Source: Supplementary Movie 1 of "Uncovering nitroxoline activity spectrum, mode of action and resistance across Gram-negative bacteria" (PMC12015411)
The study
The authors test the antibiotic nitroxoline, a metal-binding quinoline used against urinary tract infections, on many Gram-negative bacteria. They measure how it affects growth and survival, how it acts in the cell and how bacteria become resistant.

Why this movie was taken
It follows individual Acinetobacter baumannii cells (strain ATCC 19606T, according to the matching figure) during drug exposure, alongside counts of viable bacteria in culture. Cells from a 3 h culture at 37 °C were spotted on a 1% agarose pad of Mueller-Hinton medium containing 8 µg/ml nitroxoline, four times the minimum inhibitory concentration (MIC), under a coverslip. A separate movie shows the pad without drug. This is a single-panel phase-contrast view (60x oil objective) at room temperature, with no fluorescent marker; cells look dark on a grey background. Frames are 15 min apart; the printed clock runs from 00:00 to 12:00, read as hours:minutes (the methods state 10 h of imaging). Scale bar 5 µm.

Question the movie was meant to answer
What happens to the growth and appearance of individual cells during nitroxoline exposure, and when?

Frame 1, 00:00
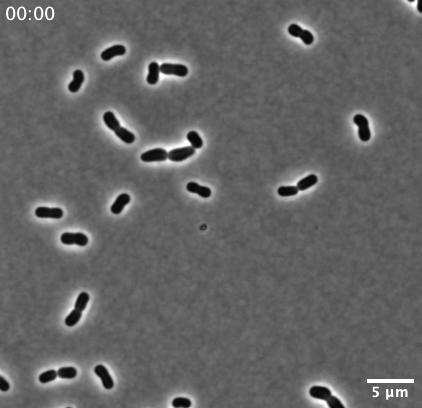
Acinetobacter baumannii is a short, plump Gram-negative rod. It grows by inserting new peptidoglycan while it extends its inner and outer membranes, then constricts at midcell and splits into two daughters. Its metalloenzymes need iron, manganese and zinc, but free copper or excess zinc is toxic, so the cell controls metal traffic tightly. Nitroxoline binds such metals. From other work, it could starve cells of metal, carry toxic metal inward, or weaken the outer membrane, where divalent cations bridge neighbouring lipopolysaccharides. At four times the MIC, the experiment asks whether single cells stop growing, keep dividing for a while, or lose integrity.

At the start the population looks like an actively dividing culture. Most cells are about 2 to 3 µm long, several are pinched at midcell, and others lie as end-to-end pairs, sisters that have probably just divided or are finishing separation. Nearly all are uniformly dark with smooth outlines. Since phase darkness reflects dense cytoplasm, their envelopes are probably still holding their contents, though this cannot prove viability. One linked pair is slightly paler inside and more tapered, which could be early stress or just a difference in focus. Drug contact began before this frame, but no widespread damage is visible yet.

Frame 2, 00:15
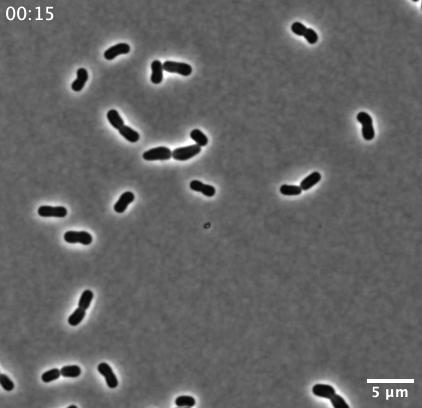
The bacteria are still growing, but far more slowly than they should. Nearly every rod that can be compared is slightly longer, by about 4% in 15 min, with the clearest gain, 7 to 8%, in the large tapered pair. Envelope synthesis and turgor-driven expansion have therefore not fully stopped. The gain is close to the measurement limit, so a small focus change could account for part of it.

No rod clearly completes division. The midcell waists stay about as deep as before, and linked sisters remain together. In the companion drug-free movie, a colony gains about a third in cell area over the same 15 min and its cells are already splitting. The move from 37 °C to room temperature alone is therefore a poor explanation, and nitroxoline is probably already slowing growth.

The cytoplasm stays dense and the outlines smooth, with no lysis or blebbing. The tapered pair noted earlier is still slightly paler inside, yet it lengthened most, which argues against it being dead or already leaking.

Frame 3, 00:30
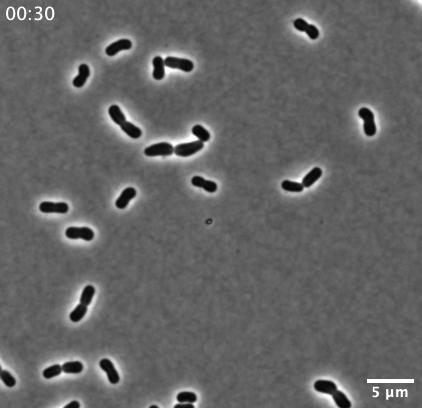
The bacteria are still growing only marginally, and division shows no measurable progress. Most rods gain 1 to 3% in length, including the tapered pair and all the linked pairs in view, while a few single rods do not change or measure slightly shorter. The single rods' midcell waists keep nearly the same width, so the division machinery is probably drawing the envelope inward very slowly, if at all.

No waisted cell has visibly split. The extra rods at the lower edge came into view as the field drifted, so they are not new daughters.

Slight elongation over two intervals argues against an immediate, complete growth block. Reserves of metal already bound in enzymes could probably sustain some synthesis for a while. Cooling is a weak rival explanation, because a colony on the companion drug-free pad has nearly doubled its cell area in its first 30 min. Cytoplasm remains dense and outlines intact, including in the slightly paler tapered pair, so there is no sign of lysis.

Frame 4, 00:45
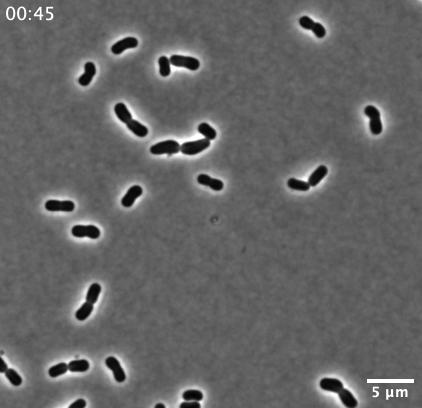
The bacteria are still elongating slowly, by about 2% in 15 min in nearly every rod, and division has not advanced to visible separation. Midcell waists keep about the same width and no waisted cell splits, so envelope is being added without measurable septum progress.

One cell goes abruptly the other way: the short rod touching a longer neighbour near the top loses about 13% of its length and also narrows, yet stays uniformly dark. Its neighbour lengthens at the same time, so a change of focus across the field is unlikely. Sudden loss of water and turgor, perhaps through a briefly leaky envelope, is a likely reading, although tilt remains possible.

A small, pale bump is now clearer on the underside of one tapered cell, and specks have appeared beside two linked pairs. These could be outer-membrane blebs or shed vesicles, which would fit destabilised lipopolysaccharide. But a speck is also appearing on bare agarose away from any cell, so material deposited from the medium is an equal candidate. Dense cytoplasm throughout argues against lysis.

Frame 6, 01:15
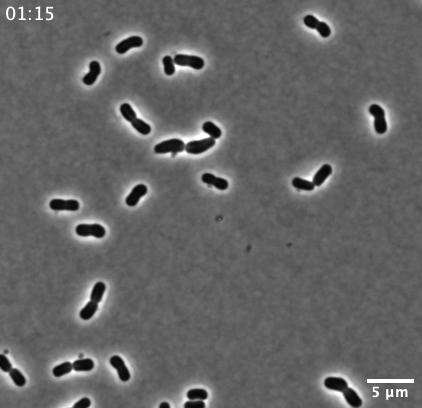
Most bacteria are still adding envelope at a crawl, about 2% in half an hour, and no waisted cell clearly splits. One linked pair near the tapered cells shows the sharpest change: between 01:00 and 01:15 it shortens by about 9% and slims, while staying fully dark. Both halves lose about 13% of their area together and neighbouring rods do not, which argues against focus. The pair has probably lost water and turgor suddenly, and the matching loss suggests its halves still share a compartment through an unfinished septum. The short rod that shrank earlier stays small and loses a little more.

The bump on the tapered cell now projects further as a small stalk, after growing over two successive frames. A new faint bump sits beside the waist of a nearby rod. These could be outer-membrane blebs, which would fit metal removal loosening the lipopolysaccharide layer. However, particles on bare agarose have appeared and are enlarging at the same time, so precipitate settling on cells would look the same. Cytoplasm stays dense throughout, so none of these changes has become lysis.

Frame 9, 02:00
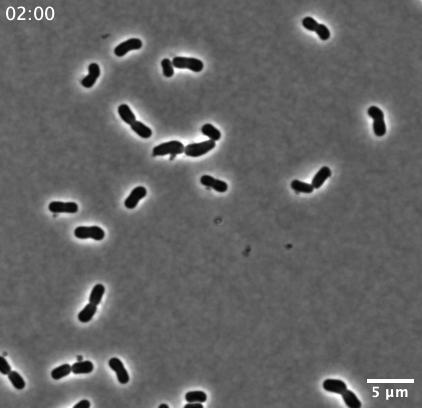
The bacteria keep elongating, ever more slowly, and none completes division. Most rods gain about 2% in 45 minutes; each change is near the measurement limit, but almost all go the same way, so growth is slowing rather than stopped. In the companion drug-free movie, cells double about every half hour over the first 75 min and fill a large colony by 02:00, so metal stress from nitroxoline is the likelier cause than cooling.

The linked pair that shrank suddenly regains its length in steps over these 45 minutes. Gradual return fits a cell that lost turgor, resealed its envelope and took water back up.

The stalk on the tapered cell lengthens steadily and that cell's free pole becomes more pointed. Small bumps on the flank of a straight rod and near the pole of a bent one enlarge over successive frames. They could be outer-membrane blebs, but particles on cell-free agarose grow over the same frames, so deposits nucleating on the cells are at least as likely. Cytoplasm stays dense, with no sign of lysis.

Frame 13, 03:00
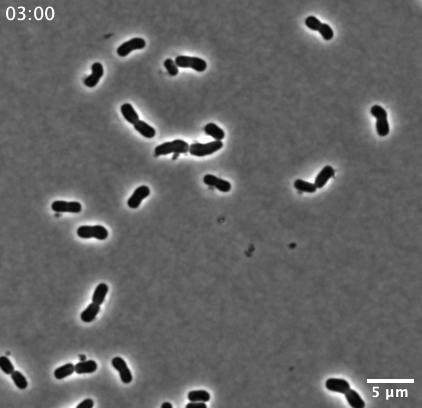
Growth has become uneven: most rods gain only about 2% over the hour and none completes division, but the paler tapered pair gains roughly 8%, lengthening through successive frames. Its outlines also become narrower and more irregular, so cell-wall insertion has probably continued without proper control of shape. Envelope stretching or flattening is also possible, and material growing at its free pole may add a little apparent length.

Surface disturbance spreads too. A bacterium in the bent linked pair develops a distinct knob at its free pole, and the bump beneath the straight rod darkens. Membrane bulging away from the wall could do this where lipopolysaccharide packing is weakened. Yet particles on bare agarose enlarge and branch over the same hour, so precipitate from the drugged medium, perhaps nitroxoline bound to metal, explains the knobs at least as well.

The short rod beside its longer neighbour keeps contracting, pivots slightly and now looks a little paler, as faint specks gather near it. Steady contraction with early paling suggests slow loss of cell contents rather than tilting. The other cells remain phase-dark.

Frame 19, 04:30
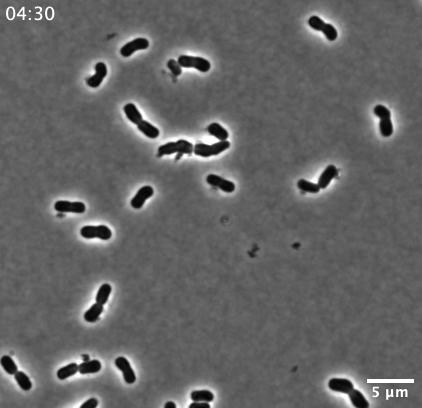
One bacterium is now losing its contents, the first convincing sign of envelope failure. The short rod beside its longer neighbour turns steadily paler through the whole 90 minutes, with no sudden step, while it keeps contracting and branched, faint material builds up at its outer side and free end. A falling phase density in a shrinking cell suggests slow leakage of cytoplasm through a damaged envelope. The cell outline persists, so the wall probably remains as a partial ghost rather than bursting. The branched material may be released contents, but similar particles grow on bare agarose, so deposits on the dying cell are also possible.

The tapered pair lengthens by another 5 to 6%, becomes more jagged and mottled, and shows a clear gap between its sisters, though still aligned end to end. These two have probably already separated as cells. Their walls are probably still expanding, or their envelopes deforming, without normal shape control. Most other rods remain dark, gain only about 2% and do not divide, so damage is strikingly uneven between cells.

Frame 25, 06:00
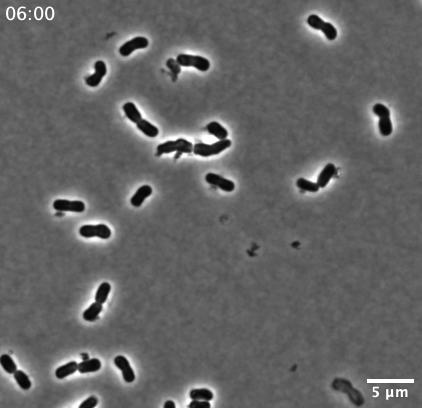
A second lysis occurs, this time abruptly: the large waisted pair near the scale bar stays fully dark through 05:45, then by 06:00 has lost most of its phase density. Its cytoplasm has probably escaped through a breach in the envelope. A dumbbell-shaped outline remains, somewhat shorter and slimmer, as expected when turgor falls and a stretched wall relaxes. Both halves emptied within the same 15 min, so they probably still shared cytoplasm through an unfinished septum, making this one stalled dividing cell. The cell had no obvious outgrowths beforehand, so visible surface bumps do not predict which bacteria lyse.

Another rod, the single one below the long linked pair, shortens by about 9% between 05:00 and 05:30 but stays dark, so turgor can probably drop without the cytoplasm being lost. The first ghost fades further, more slowly than before.

The tapered pair gains about 3%. Other bacteria stay dark and undivided but still lengthen by about 2%. The straight rod below the tapered pair has lost most of its waist, which widens instead of pinching, so its constriction has probably been abandoned. Division is blocked generally, while lysis is sporadic and delayed.

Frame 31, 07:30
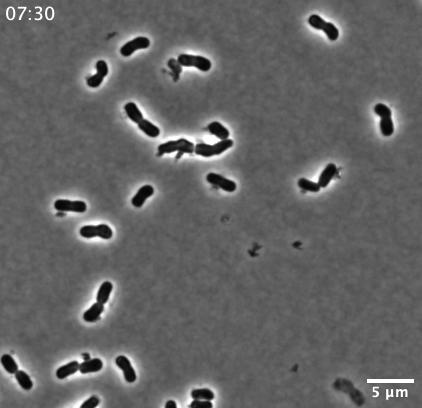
The population survives these 90 minutes without another lysis or any completed division, and its growth is down to a trickle. Most rods lengthen by only 1 to 2%, but nearly all change in the same direction, so a little wall synthesis or expansion probably continues. Their cytoplasm stays phase-dark, so the inner membrane probably still retains most macromolecules. That shows physical integrity, not the ability to regrow, which only viable counts could test. The single rod that shrank suddenly before 05:30 regains most of its length, as expected if its envelope resealed and it took up water again.

The cell that emptied by 06:00 keeps its dumbbell shape but goes from fairly even with a clear rim to blotchy and less sharply outlined. Its peptidoglycan probably still holds the form while the remaining cytoplasm clumps or leaks and membrane fragments rearrange. The absence of any recovery supports irreversible lysis. The older short ghost hardly changes, so most of its loss is probably over.

The tapered pair remains dark and jagged, with perhaps 2% more length in one sister. A faint outgrowth becomes clearer on the flank of the neighbouring linked pair, either a small envelope bleb or a deposit like those on bare agarose.

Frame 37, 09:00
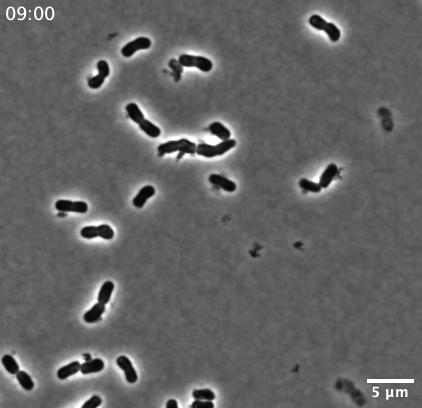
A third bacterium lyses, as abruptly as the second: the bent, waisted cell on its own, far from the cluster, is still fully phase-dark at 07:45 and a pale ghost by 08:00. Its cytoplasm probably escaped through an envelope breach. The remaining outline is clearly shorter and slimmer, as expected when turgor collapses and the wall relaxes. Both halves empty within the same 15 min, again suggesting an unfinished septum. Two of three lysed cells were thus clearly waisted, so stalled division sites could be weak points, though many other waisted cells survive.

In the same 15 min the straight rod below the tapered pair shortens by about 10% and narrows along both halves, yet stays dark. By 09:00 it has regained about 3%. Sudden partial turgor loss followed by slow refilling fits this better than a tilt, and it shows that a cell can shrink sharply without emptying.

The tapered pair gains about 4%. Most other bacteria remain dark, undivided and nearly constant in length, with a median gain below 1%, and the older ghosts show no recovery.

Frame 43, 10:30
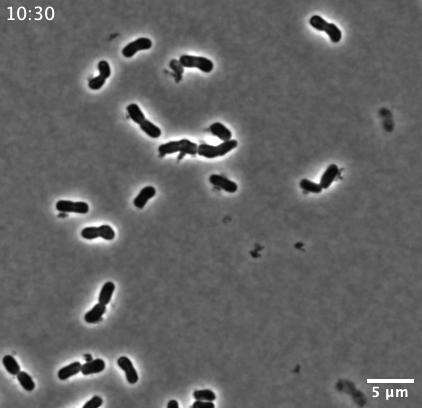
The bacteria remain almost arrested. Over these 90 minutes no further cell lyses and no waisted cell completes division, and most lengths change by no more than about 1%, within error, although a few single rods still gain 2 to 3%. Even the tapered pair has effectively stopped, so remaining wall synthesis is probably very slow. The existing outgrowths barely enlarge. The particles on bare agarose have also stopped growing, as expected if both come from the same material running out of the medium.

The clearest change among the dead cells is in the most recent ghost, whose fairly even interior becomes patchier, with dense material in each half and a paler waist. The second ghost changed in the same way after lysis, probably as residual cytoplasm clumped or leaked while the peptidoglycan kept the cell's form.

The straight rod that shortened near 08:00 stays phase-dark and regains another 2%, so its loss of turgor was probably partly reversible. Another single rod narrows between a swollen end and a slimmer half, from about 0.85 to 0.75 µm, without splitting, so its wall is probably being reshaped rather than divided. Dense cytoplasm still cannot tell stasis from death.

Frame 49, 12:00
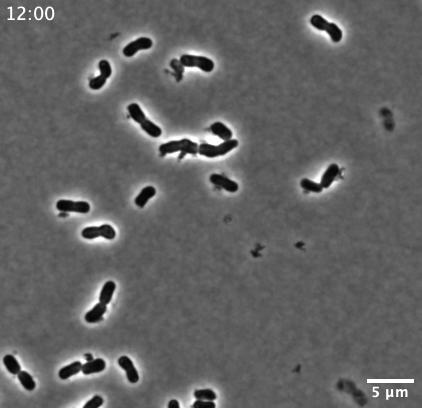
The bacteria end nearly arrested. Most rods change length by less than 1%, no waisted cell has split, and the tapered pair keeps its jagged form. The straight rod that shrank near 08:00 is almost back to its earlier length, while the single rod below the long linked pair shrinks by about 6% in two small steps, so some cells still lose and regain turgor. The three ghosts keep their patchy, pale interiors, so leakage and rearrangement inside their walls have probably run their course. The outgrowths hardly change.

No bacterium has lysed since 08:00, so lysis does not spread steadily through the population. One possibility is that envelopes fail mainly while wall-cutting enzymes at growth or division sites still outpace synthesis, and that the risk falls once both stop.

Cooling alone cannot explain twelve hours without a waisted cell splitting: in the companion drug-free movie, cells divide within the first 15 min. Metal disruption by nitroxoline is the likelier cause. Most cells end phase-dark and intact, but visible lysis could underestimate killing. In broth at 37 °C, 8 mg/L lowered viable counts of two other A. baumannii strains by up to 1,000-fold in 24 h (PMC11791683), and E. coli can leak protein while staying phase-dark (PMC3869158).

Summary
A. baumannii grows by coordinating synthesis of wall and membranes, then constricts at midcell to divide. Nitroxoline binds the metals on which its enzymes and outer membrane depend. At 00:00 the rods are dense and smooth, many waisted or paired. No waisted cell splits over 12 h.

Elongation slows but does not stop at once. Most rods gain about 4% in the first 15 min, 2% per hour around 03:00 and under 1% per hour after 07:30. Most end about 10–30% longer, although a few barely change. The tapered pair lengthens by roughly 45%, becoming jagged from about 03:00, so envelope expansion continues without normal shape control.

Three bacteria lose their contents: a short rod that shrinks at 00:45 and fades gradually from about 02:30 to 06:00, a waisted cell between 05:45 and 06:00, and another between 07:45 and 08:00. Three others shrink by about 9–10% within 15–30 min, stay dark and then regain most or all of their length. Outgrowths appear on cells from about 00:45, while similar particles grow on bare agarose.

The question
Division fails from the start: comparing 00:00 with 12:00 shows waisted cells still unsplit. Elongation is slow and decelerating rather than abruptly blocked. Appearance changes locally by 03:00, when the tapered pair is distorted and outgrowths are clear. Lysis is later and sporadic: the frame at 07:30 shows two ghosts, and 12:00 shows all three among roughly twenty cells or pairs.

The companion drug-free movie points to nitroxoline rather than cooling. Its cells divide within 15 min and one colony grows almost fivefold in cell area by 01:15, doubling about every 33 min. That pad helps less later, because its crowded colonies almost stop expanding after about 02:00, and at least one edge cell there also turns pale by 09:00. A few late ghosts alone are therefore weak evidence for drug-induced lysis. Phase-dark cells could be static or dead, so viable counts must measure killing.

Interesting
Elongation is uncoupled from division. Most waists do not deepen although their cells lengthen, and in the straight rod below the tapered pair the waist widens from about 0.75 to 1.0 µm, as if constriction were abandoned. Metal disruption might impair the constriction machinery more than elongation. I am confident of the uncoupling, not the cause; fluorescent D-amino acids and tagged FtsZ, with metal add-back, would test it.

Sudden shrinkage without emptying recurs in single cells while neighbours are unchanged, which argues against focus. Transient turgor loss through a membrane that reseals is my guess. In one linked pair both halves shrink together, suggesting a shared compartment. Lysis itself may take two courses: the short rod leaks for hours, whereas two waisted cells empty within 15 min. Faster imaging with propidium iodide and a cytoplasmic fluorescent protein could locate the breaches.

The outgrowths may not be blebs. Particles on cell-free agarose appear from 00:30, branch, and level off much as the outgrowths do, and I see none growing on bare agarose in the drug-free movie. Nitroxoline–metal precipitate is therefore at least as likely as outer membrane. A cell-free drug pad, membrane dye and elemental mapping would distinguish them.

